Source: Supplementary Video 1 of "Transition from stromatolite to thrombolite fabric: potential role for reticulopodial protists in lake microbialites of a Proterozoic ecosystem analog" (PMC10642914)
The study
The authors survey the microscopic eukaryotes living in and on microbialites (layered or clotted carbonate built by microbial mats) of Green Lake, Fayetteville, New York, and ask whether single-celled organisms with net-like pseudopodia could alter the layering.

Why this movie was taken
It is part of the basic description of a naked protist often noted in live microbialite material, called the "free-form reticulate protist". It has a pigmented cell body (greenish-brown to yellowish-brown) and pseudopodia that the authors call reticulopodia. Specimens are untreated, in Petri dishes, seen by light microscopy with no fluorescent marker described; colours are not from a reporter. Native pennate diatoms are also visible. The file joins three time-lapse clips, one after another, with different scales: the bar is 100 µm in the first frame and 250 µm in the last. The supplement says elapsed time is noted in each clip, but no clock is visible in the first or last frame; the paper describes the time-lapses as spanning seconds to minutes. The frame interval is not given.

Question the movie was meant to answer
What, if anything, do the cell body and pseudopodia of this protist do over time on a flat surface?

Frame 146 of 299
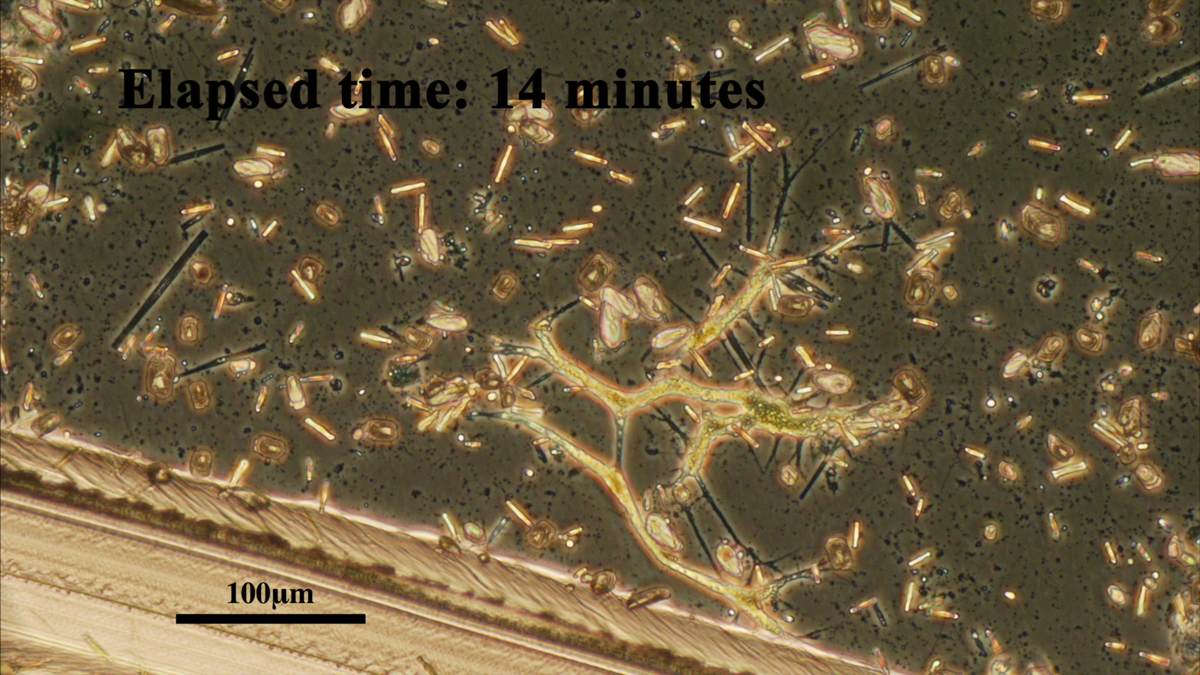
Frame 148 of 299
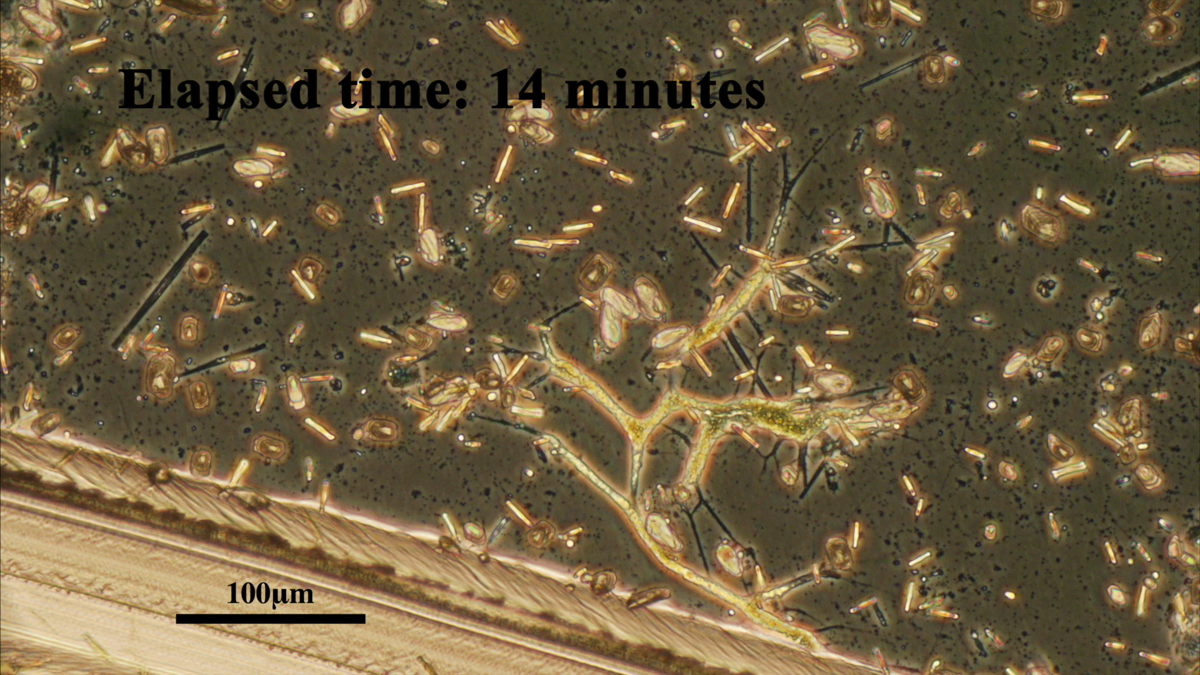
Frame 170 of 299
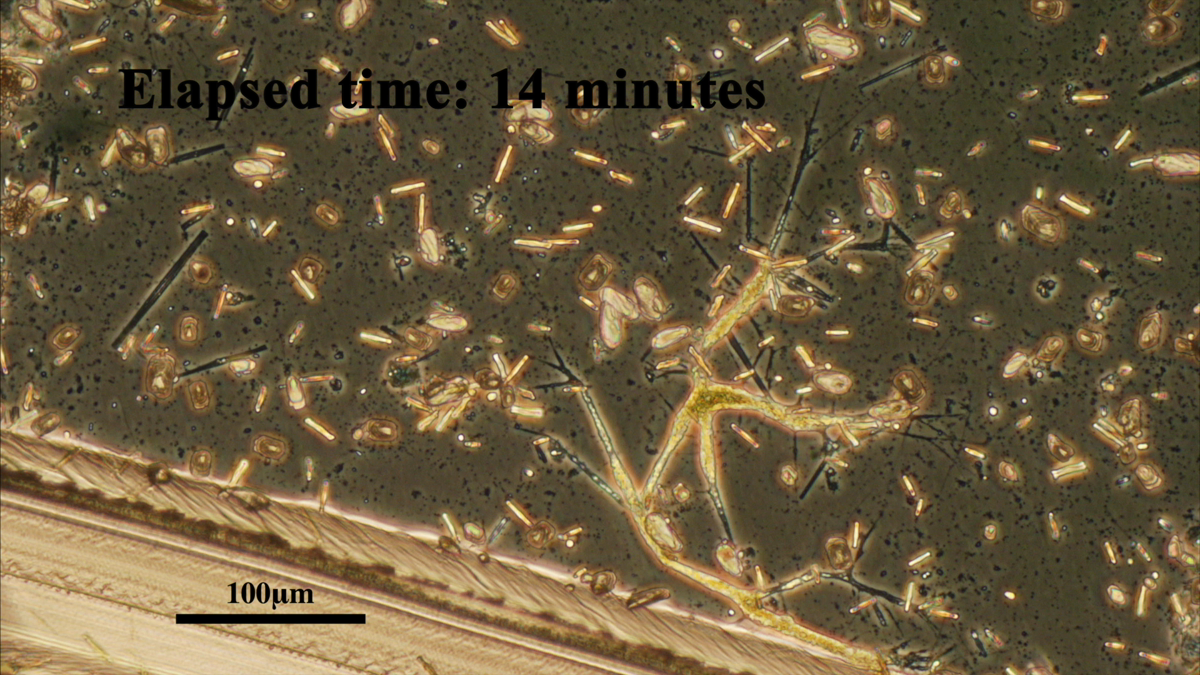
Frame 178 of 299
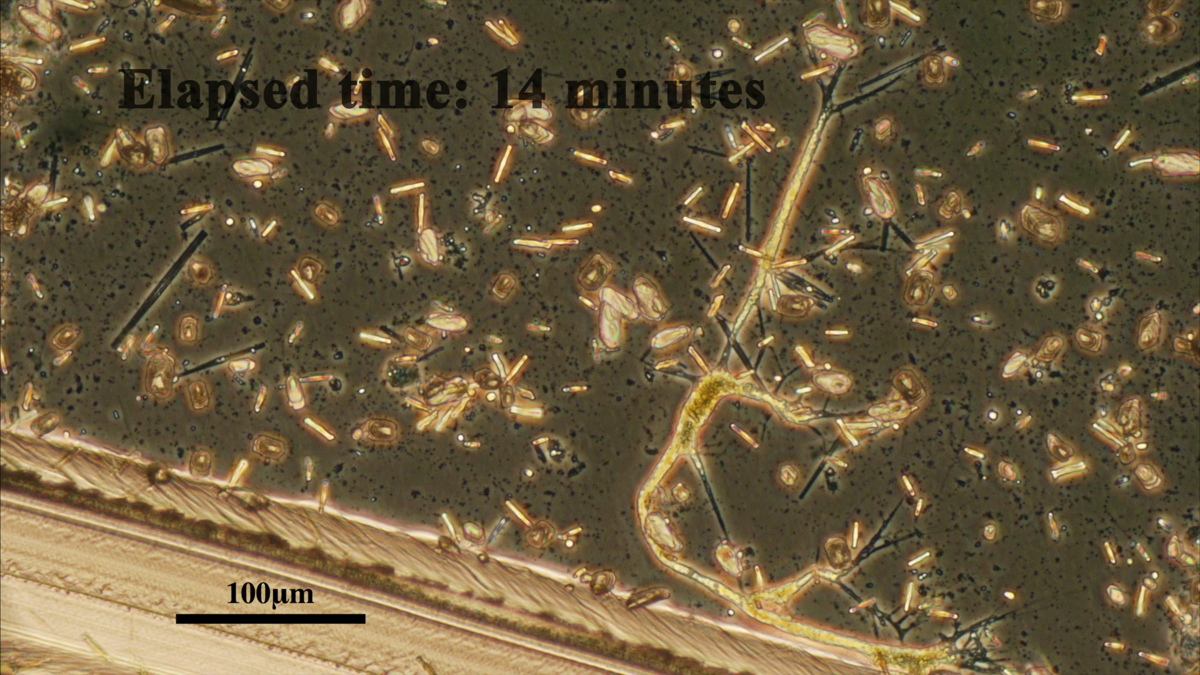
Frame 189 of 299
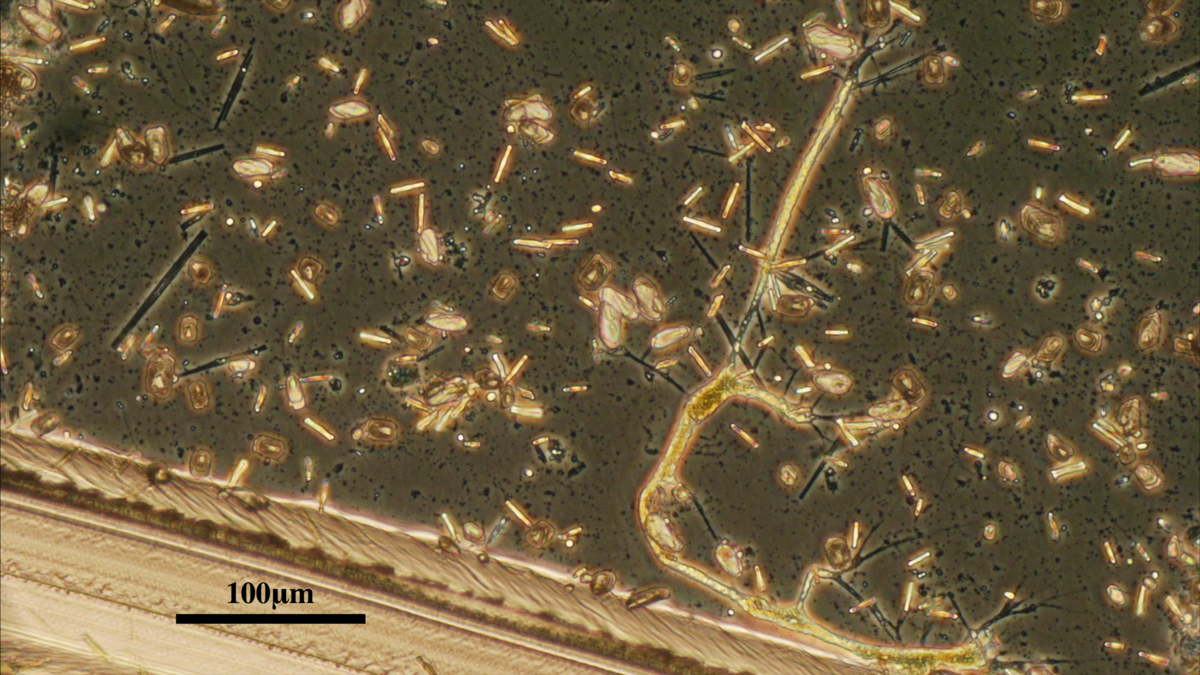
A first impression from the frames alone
Complete release of the rear coincides with a sudden long filling of the front arm. Seen: through frames 146-170 the two trailing trunks shrink gradually. Between 170 and 178 both vanish, the main trunk relaxes into a smooth curve, and pigmented cytoplasm fills about 85 µm of the upper arm's formerly dark strand. Inference: rear release and front filling may be mechanically or hydraulically coupled, so that losing the rear anchors frees volume or tension that drives a surge, rather than the front advancing at its own steady rate. At most about two exposures separate the states, so order and cause are unresolved.

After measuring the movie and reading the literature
Lake amoeba fills one arm as others empty
In one cell, between two pictures about a minute apart, the trailing arms of a net-like lake protist finished emptying while a leading arm filled, but other parts emptied and a second front filled in the same gap, so the movie does not show that release of the rear caused the filling.

Order and cause cannot be tested in this movie: there is one event, in one cell, between two exposures. What can be tested is what moved.

The protist in clip 2 is a branching, yellow-pigmented cell that sends dark strands ahead of its body. The reader saw two trailing trunks vanish while a leading arm filled. That coincidence is real. Clip 2 contains 15 exposures in 14 minutes, and the change falls between frames 171 and 172. The upper arm's pigment edge stayed near 70 µm, then stood at 142 µm. It is the largest filling step of 14, though a 532 µm2 piece filled in another step against 711 here.

Two details change the story. The trailing trunks had been emptying faster and faster and left a strand and stub at 172; the main trunk becomes a smooth curve only at 178, after the filling. And the rear was one donor of at least four. The trailing V lost 56 thousand units, the base of the filling arm 48, the right arm 42 and the inner strand 33, while the upper arm's far part gained 113 and the lower arm 103. The step nearly balances (+5%), although the total wanders from 748 to 901 over the clip. The arm's base kept emptying after the rear was empty, so part of the filling is best read as a local slide. The rest passed a thin neck from unknown donors.

The clip supplies a comparison. In two earlier steps with the forward strand already present, the trailing region lost as much or more without filling the upper arm, and across 14 steps the two are uncorrelated. This argues against simple volume transfer. It does not exclude a trigger at final detachment.

Clip 3 gave a warning. Its two separate cells both make their largest step in the same gap, which suggests uneven spacing of exposures in this film. In the small cell a strand also shortens in that gap, which would favour the reader's idea were the neighbour not jumping too. In clip 2 the drift also jumps at the event, although two of three background areas show no longer gap. The suddenness may therefore be partly a timing effect.

Redistribution of cytoplasm among arms is the best account for this cell. Opposed growth and retraction linked by flow is established in Physarum. The source reports only that bodies and pseudopodia move, nearly 500 µm in 14 minutes; Figures 4 and 6 and the supplement add no time course. Filming at one frame per second would settle the order.

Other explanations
1) Uneven exposure spacing exaggerates the suddenness, about 18% (raised after the check). For: drift jump and greatest turnover at this step; in clip 3 two separate cells both make their largest filled piece in one gap (1180 and 207 µm2, 255->265), as an irregular interval would produce. Against: two of three clip-2 backgrounds are not raised; equal drift occurs early in the clip; the front had been static for minutes.
2) Rear release triggers the front by tension or pressure (the reader's idea), about 10%. For: same gap, accelerating withdrawal; in clip 3 the small cell's upper strand shortens in the gap of its largest fill, but its neighbour jumps too. Against: the trailing region lost 57 and 78k in 139->145 and 145->151, with the forward strand present, and the upper arm changed by -1 and +7k (event: 54k and +113k); over 14 steps r = 0.04, and -0.50 without the event; the trunk curve forms after the filling. A trigger acting only at final detachment is not excluded.
3) Front contraction pulls the rear off, about 6%. For: trunk straightens last. Against: rear withdrawal began many exposures earlier.
4) Independent arms coinciding by chance, about 6%. For: one event only. Against: near balance of losses and gains in the step.

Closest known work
Nearest opened: PMC8782570 (passages), Physarum polycephalum. Contractions drive cytoplasmic flow and mass redistribution; in a single tube one front grows at the expense of the other with a travelling wave. Same: opposed growth and retraction in a tubular cell. Different: unrelated and larger organism, 3 s sampling, calculated flow. Left as new here: one unquantified-flow example in a Chlamydomyxa-like reticulate protist.
PMC6478327 (opened at passages): hydrodynamic link of front and tail in Physarum mesoplasmodia; fan-shaped, no anchored branches.
PMC3280292 (opened at passages): Leptophryidae continually change outline and form branched networks; no transport measured.
PMC6863396 (search opening only): membrane tension and rear retraction in vertebrate cells.
PMC10642914, the source (opened at passages): movement reported, not this event.
No Chlamydomyxa motility study was found; older literature was not reachable.

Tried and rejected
Rear-loss against front-gain over 14 steps: upper arm r 0.04; lower arm r 0.42, p 0.14; one-step lag negative. Earlier draft claims withdrawn: that clip 3 shows only gradual filling (the small cell has its largest step, 207 µm2 filled and 224 emptied, at 255->265), and that a longer gap is very unlikely. The small cell's strand dark fraction falls 0.90 to 0.35 over 255-285 and its arm length rises 25 to 37 µm over 265-295, but that arm measure overlaps the cell body and is weak. In clip 3 the field also shifts 1.65 px at 255 and 265; images were registered, and an empty control area shows no filled pieces in that gap. Focus change in clip 2: rejected. Region outlines were hand-drawn; across thresholds the rear share varies 16-65k, hub plus main trunk +3 to +14k, and the four donors and two recipients stay the same.

